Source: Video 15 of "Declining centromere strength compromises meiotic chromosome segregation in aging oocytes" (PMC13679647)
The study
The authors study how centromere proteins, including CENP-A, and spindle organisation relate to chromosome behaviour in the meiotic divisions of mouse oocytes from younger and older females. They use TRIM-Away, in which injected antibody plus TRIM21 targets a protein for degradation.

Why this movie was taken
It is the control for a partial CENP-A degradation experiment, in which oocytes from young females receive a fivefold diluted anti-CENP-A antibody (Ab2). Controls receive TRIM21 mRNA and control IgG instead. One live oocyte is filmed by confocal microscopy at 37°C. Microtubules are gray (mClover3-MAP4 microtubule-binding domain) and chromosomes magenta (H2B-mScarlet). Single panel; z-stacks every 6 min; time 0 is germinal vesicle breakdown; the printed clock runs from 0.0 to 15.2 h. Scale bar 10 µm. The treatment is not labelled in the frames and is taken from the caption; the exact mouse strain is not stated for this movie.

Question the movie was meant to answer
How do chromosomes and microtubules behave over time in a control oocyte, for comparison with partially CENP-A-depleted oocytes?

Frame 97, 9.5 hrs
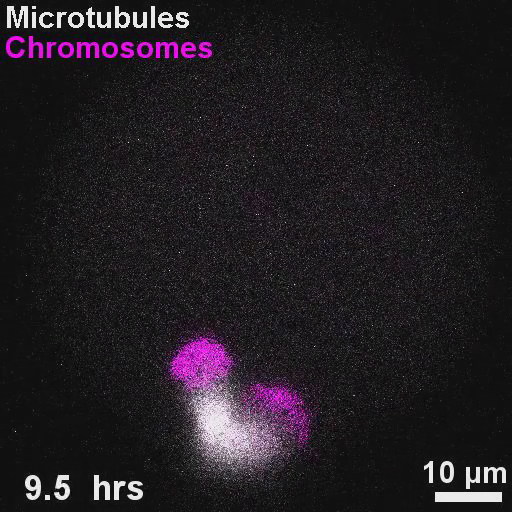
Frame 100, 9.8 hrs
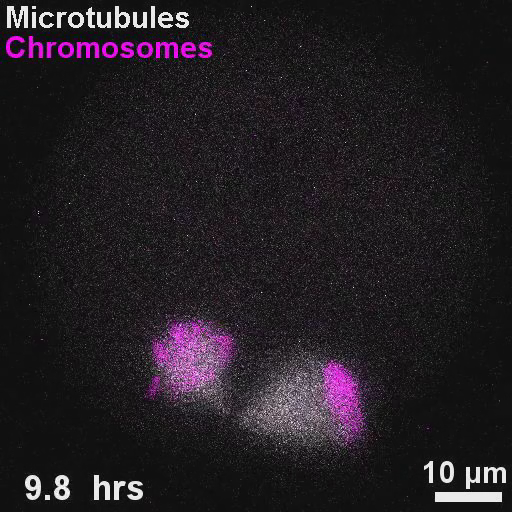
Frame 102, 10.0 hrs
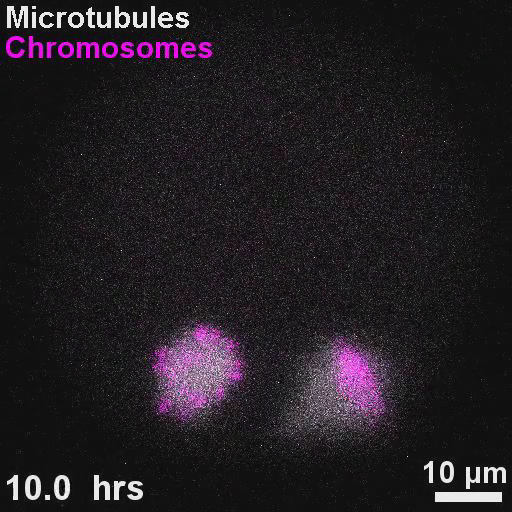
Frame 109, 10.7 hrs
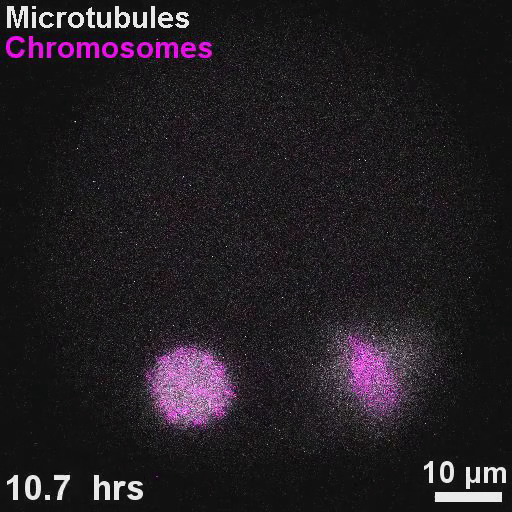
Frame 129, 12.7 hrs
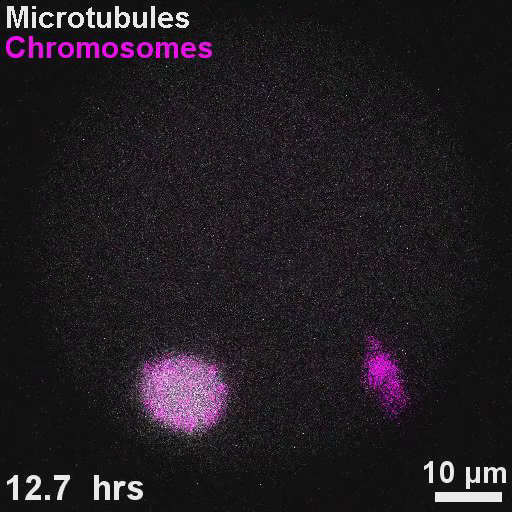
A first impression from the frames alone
Polar body microtubules disperse into an even disc, then the whole MAP4 signal disappears within one interval. The contact sheets show MAP4 signal on both faces of the plate at 10.8 h and bare H2B chromatin at 11.2 h. My denser notes record an even, sharp-edged disc about 20-24 µm across at 10.9-11.1 h that keeps most of its signal, then nothing one frame later. Microtubule loss alone should leave diffuse reporter in a closed cell, so I infer two steps: depolymerisation inside an intact polar body, then rupture or sudden leakage. The order suggests a trigger, such as calcium or energy loss, acting before the membrane fails. The disc also implies the polar body was already largely sealed from the oocyte, since the reporter did not simply even out with the egg cytoplasm.

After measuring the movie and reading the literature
A polar body bursts after losing its microtubules
In one of six filmed mouse oocytes, the small discarded sister cell lost its microtubule structure while still holding its contents, its chromosomes tightened, and about 12 minutes after the start it burst and spilled its fluorescent contents outside the egg.

The first polar body is the small cell a mouse oocyte discards at the end of meiosis I. In this control oocyte it dies on camera. This is one event among six oocytes examined, and no membrane, calcium or dead-cell marker is present, so the cause and the moment of first membrane damage are untested.

Until 10.9 h the polar body holds an angular microtubule array on both faces of its chromatin plate. At 11.0 and 11.1 h the array gives way to a smooth disc about 24 µm across: signal near the plate falls, signal further out rises, and unevenness nearly halves. Summed signal drops only from 485 to 406 thousand units, so the reporter mostly spreads and stays. At 11.2 h it is 36, then zero.

Where did it go? Focus loss is unlikely, because the polar-body chromatin stays bright and egg spindle and outline hardly change. It did not enter the egg, whose cytoplasm does not rise. It went outside: at 11.2 h alone, a faint halo lies outside the egg on the polar-body side, about 8 standard deviations up in the bottom arc, gone 6 min later. A small part may be a whole-frame offset, and that arc was already slightly up at 11.1 h.

The chromatin tightens too. Half-maximum area is within its earlier range at 11.0 h, clearly smaller at 11.1 h, and smaller again after release, while egg chromatin does not change; clipping does not explain this. The plate jumps about 2.5 µm at release. The order seen is therefore dispersal, compaction, release.

The first reader's two steps stand, one frame later than noted. A trigger acting before membrane failure does not: dying macrophages leak ions about 10-15 min before rupture, so an early small lesion could itself remove microtubules. MAP4 unbinding without depolymerisation also remains possible.

The event occurs in none of five other MAP4 movies, two controls and three CENP-A-depleted. Isolated low values in three of them were small pieces beside strong MAP4 signal, not lysis. One control array became diffuse without lysis, which weakens any claim that dispersal commits a polar body to burst. Nothing follows about CENP-A.

The source text and Fig. S5 legend do not score polar-body fate; the figures could not be opened, and the three supplements are unrelated. Early degeneration of mouse PB1 is in print. What is left is a well-resolved order of events in one polar body, modest in interest.

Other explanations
1. Focus, z-range or stage loss: about 3%. For: only a projection is available. Against: H2B of the same polar body stays, egg outline and spindle little changed, no return in 41 frames, spill halo.
2. Back-flow into the egg or fusion: about 3%. Against: my estimate of the rise is +1.6 (maximum projection) to +2.5 (sum/mean); observed -0.3. Plate stays separate.
3. Bleaching or degradation in an intact polar body: about 2%. Against: one-step loss, outside signal, egg MAP4 unaffected.
4. Normal array disassembly with an unrelated later leak: about 10%. For: slow decline from frame 104; v5 array becomes diffuse without lysis. Against: the two are about 12 min apart, with compaction between.
5. Membrane already leaking protein when the disc forms: about 5%. For: about 16% of display signal goes during dispersal; bottom arc slightly up at 113. Against: most signal is held for two frames. A leak of small ions only before 112 is compatible with the best explanation and cannot be excluded.

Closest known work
Nearest: PMC9337984 (opened at passages), which says the mouse PB1 'degenerates soon after extrusion', citing earlier work. Same: early loss of PB1. Left as new: the order, within 6-min frames, of MAP4 dispersal, chromatin compaction and release of contents, in one polar body.
PMC6294780 (opened): live macrophage pyroptosis; ion entry and swelling about 10-15 min before sudden rupture, nuclear condensation with rupture. Same: staged lysis on a similar time scale. Differs: macrophages, no microtubule reporter in the passages read; no evidence of pyroptosis here, swelling not measurable.
PMC3179692 (opened): polar bodies destined for apoptosis or degeneration; no filmed death in the passages read.
PMC10654508 (opened): meiotic midbody; passage returned not about PB1 lysis.
PMC8167089 (abstract opening only): ferroptosis, calcium rise before bursting.
Ten title/abstract searches found no film of the order of events in PB1 death; older or paywalled work is not covered.

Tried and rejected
Compaction starting in the same frame as dispersal (my first draft): narrowed, since half-maximum area at 112 lies within the earlier range. Swelling: contour radius 67 -> 72 -> 77 px, but spreading reporter does the same. Pressure recoil: egg chromatin moves 177 -> 186 px at the step, but similar to its earlier drift and the outline does not follow. Red-channel spill: equals the green, as expected of a gray overlay, so it says nothing about H2B. Whole-frame step test: false drops in v16 under the caption; replaced by the chromatin-anchored test, whose 19 low values in v4, v5 and v6 were checked and are not lysis.

